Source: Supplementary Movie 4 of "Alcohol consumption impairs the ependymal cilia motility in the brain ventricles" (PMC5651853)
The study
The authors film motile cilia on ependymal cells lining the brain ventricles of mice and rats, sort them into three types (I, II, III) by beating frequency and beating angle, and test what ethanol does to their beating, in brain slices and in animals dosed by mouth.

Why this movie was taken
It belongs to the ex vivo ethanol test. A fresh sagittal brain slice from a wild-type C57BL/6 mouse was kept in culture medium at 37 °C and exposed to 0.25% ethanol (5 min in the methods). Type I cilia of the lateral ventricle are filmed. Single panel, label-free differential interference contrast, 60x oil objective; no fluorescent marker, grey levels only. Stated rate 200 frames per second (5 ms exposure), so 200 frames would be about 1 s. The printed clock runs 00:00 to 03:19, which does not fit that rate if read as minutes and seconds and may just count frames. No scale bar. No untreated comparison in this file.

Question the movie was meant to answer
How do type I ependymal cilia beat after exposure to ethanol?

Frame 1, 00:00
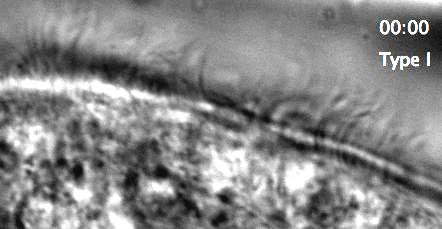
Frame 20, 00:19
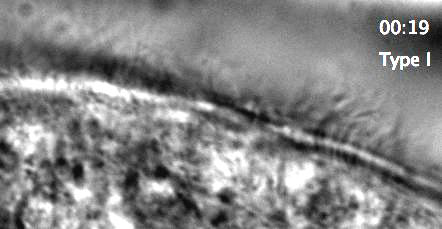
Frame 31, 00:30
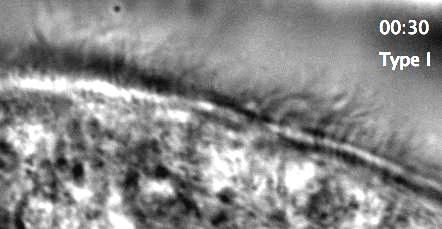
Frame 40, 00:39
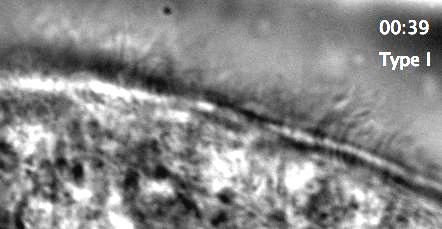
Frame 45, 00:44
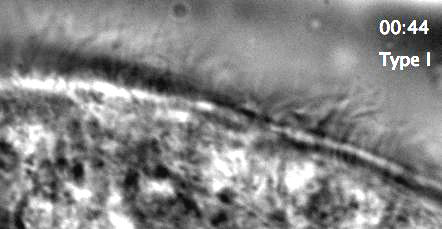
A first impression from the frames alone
A ladder of beat rates along one short stretch of epithelium. Seen and measured earlier: repeats of about four, three and two counts follow one another along the flow direction, then a broader slower rhythm beyond the sparser stretch (about 49, 69, near 100 and 33 to 38 Hz at the stated rate). Established: coupled cilia often synchronise or form metachronal waves, with the strongest coherence within one multiciliated cell. Inference: the steps may mark individual ependymal cells that hold their own rate despite sharing fluid. All are labelled type I, so the label would cover a wide spread. Faster beats could also be aliased to these values, so the order of the ladder is not secure. The two-count patch is probably not just double the 49 Hz patch, since 98 Hz would have changed its odd/even order within 1 s.

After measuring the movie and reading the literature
Cilia patches beat at several separate rates
In one short film of mouse brain lining, three neighbouring patches of beating hairs flicker at clearly different rates rather than one shared rate, but the camera was too slow to fix the true rates and it is untested whether each patch is one cell.

Do cilia along one short stretch of ventricle wall share a rate? In this one movie they do not, but no test here can tie a patch to a cell: there is no border dye, no scale bar and no faster film.

Three of the four rhythms named by the first reader are strong and local. The far-left tuft flickers at 49 Hz, the next stretch at 69 Hz, and the sparser stretch in frame pairs at 100 Hz; the fourth, 34-39 Hz, is weak and broad. Shuffling frame order removes every patch in 6 of 6 trials. At the one boundary measured, 49 to 69 Hz, the change is a step: 69 Hz power rises from about three to 43 times background in 15 pixels, with no raised line between.

The word ladder is too neat. Lines at 90, 93, 96, 73, 80 and 52 Hz also appear, some overlapping or out of order, and 50-52 Hz returns past the 69 Hz patch. The slice trembles at 93, 85, 90 and 68 Hz, so the 90 and 93 Hz lines are insecure; the three main patches survive removal of that motion. The 100 Hz rhythm is absent from water and tissue, but is weaker at first and changes its pattern.

Aliasing can be shown, not merely suspected. Of 5 patches whose overtone should fold back, 4 show the predicted line and one fails. Two were tested against boxes elsewhere, 69 and 73 Hz, and both are phase-locked with the reversed sign that folding predicts (R 0.97 and 0.98, p about 0.005). Motion above 100 Hz is therefore in the file, and some apparent rates are overtones. This cannot tell 69 from 131 Hz, so the order of rates stays insecure.

A clear mosaic recurs in 1 of 5 other movies opened: untreated Movie 3, with local lines near 27, 37, 47, 58 and 62 Hz in a film labelled below 30 Hz. Ethanol is thus not required, though its effect is untested. Movies 2 and 5 mostly show one slow rhythm, Movie 1 is weak, and Movie 7 cannot be judged.

The paper counts beats by eye; its four figures, supplement text and the passages read show no map within a field. Frequency patches, with rates matched to single cells, are known in zebrafish nose, and local synchrony in zebrafish brain. What is left is a mouse example. Filming above 500 frames per second with a junction dye would show whether patches are cells.

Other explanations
1. One shared rate split by overtones and folding: explains the 61.6, 54.5 and probably the 98.5 Hz lines, but 49, 69, 73 and 100 Hz are not overtones of one another and sit in different places; about 0.05.
2. Slice vibration or lamp flicker: real for 85 and 93 Hz and possibly 68 and 90 Hz, but the 49, 69 and 100 Hz patches are local and survive regression; about 0.05 for those three.
3. A smooth gradient: disfavoured at the one boundary measured, untested at the others.
4. Different depths of the wall projected together: likely contributes to overlapping lines; it keeps separate rates but weakens any order along the border and the cell reading; about 0.5 as a contributor.
5. Wrong frame rate (inferred from exposure time): rescales all values, keeps the patches. Frame spacing could not be verified.
6. Ethanol breaking synchrony: untested, as there is no paired film of this field; the mosaic in untreated Movie 3 shows only that ethanol is not needed.

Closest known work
Nearest: PMC9940908 (passages read). Zebrafish nose beats in stable frequency patches; a single cell's rate matches its patch better than the rest of the carpet; adult zebrafish brain (tela choroida) is also heterogeneous with only local synchrony, coherence dropping at about 30 um. Same kind of result. Left as new here: a mouse lateral ventricle example, with faster rates and a folded-overtone check, but without cell labels.
PMC9178357 (passages read): mouse airway and third-ventricle ependyma above 600 fps, 4-52 Hz overall; advises sampling 3-4 times the beat, so 200 fps is too slow for the 69-100 Hz lines. Not about patches.
PMC3555703 (passages read): rat ependyma at 400 fps; warns that large apertures may include areas beating at different frequencies.
PMC3607980 (passages read): ependymal rates of 34-52 Hz, with a coloured per-region frequency chart.
PMC3626944 (passages read): no significant effect of 0.1-1% ethanol on rat ependymal beat.
PMC2791093 (passages read): mouse lateral ventricle mean baseline 11.4 Hz.
Pellicciotta 2020 (entrainment of mouse brain cilia) was seen only in a reference list, not found by search, not read.

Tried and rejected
Camera two-frame alternation as the source of 100 Hz: rejected, absent in water and tissue. 100 Hz as the overtone of a local 50 Hz beat: no 50 Hz line there. Overtone position to choose between f and 200 - f: cannot work, both fold to the same place. Phase locking for 62.5 Hz in Movie 3: failed (R 0.40). Reading a wave direction from phase: coherence fell to about 0.3-0.55 by 10 px, not used. Debris tracking to test frame spacing: the tracker jumped between particles, inconclusive. Cell borders: not visible, step-to-border match untestable.

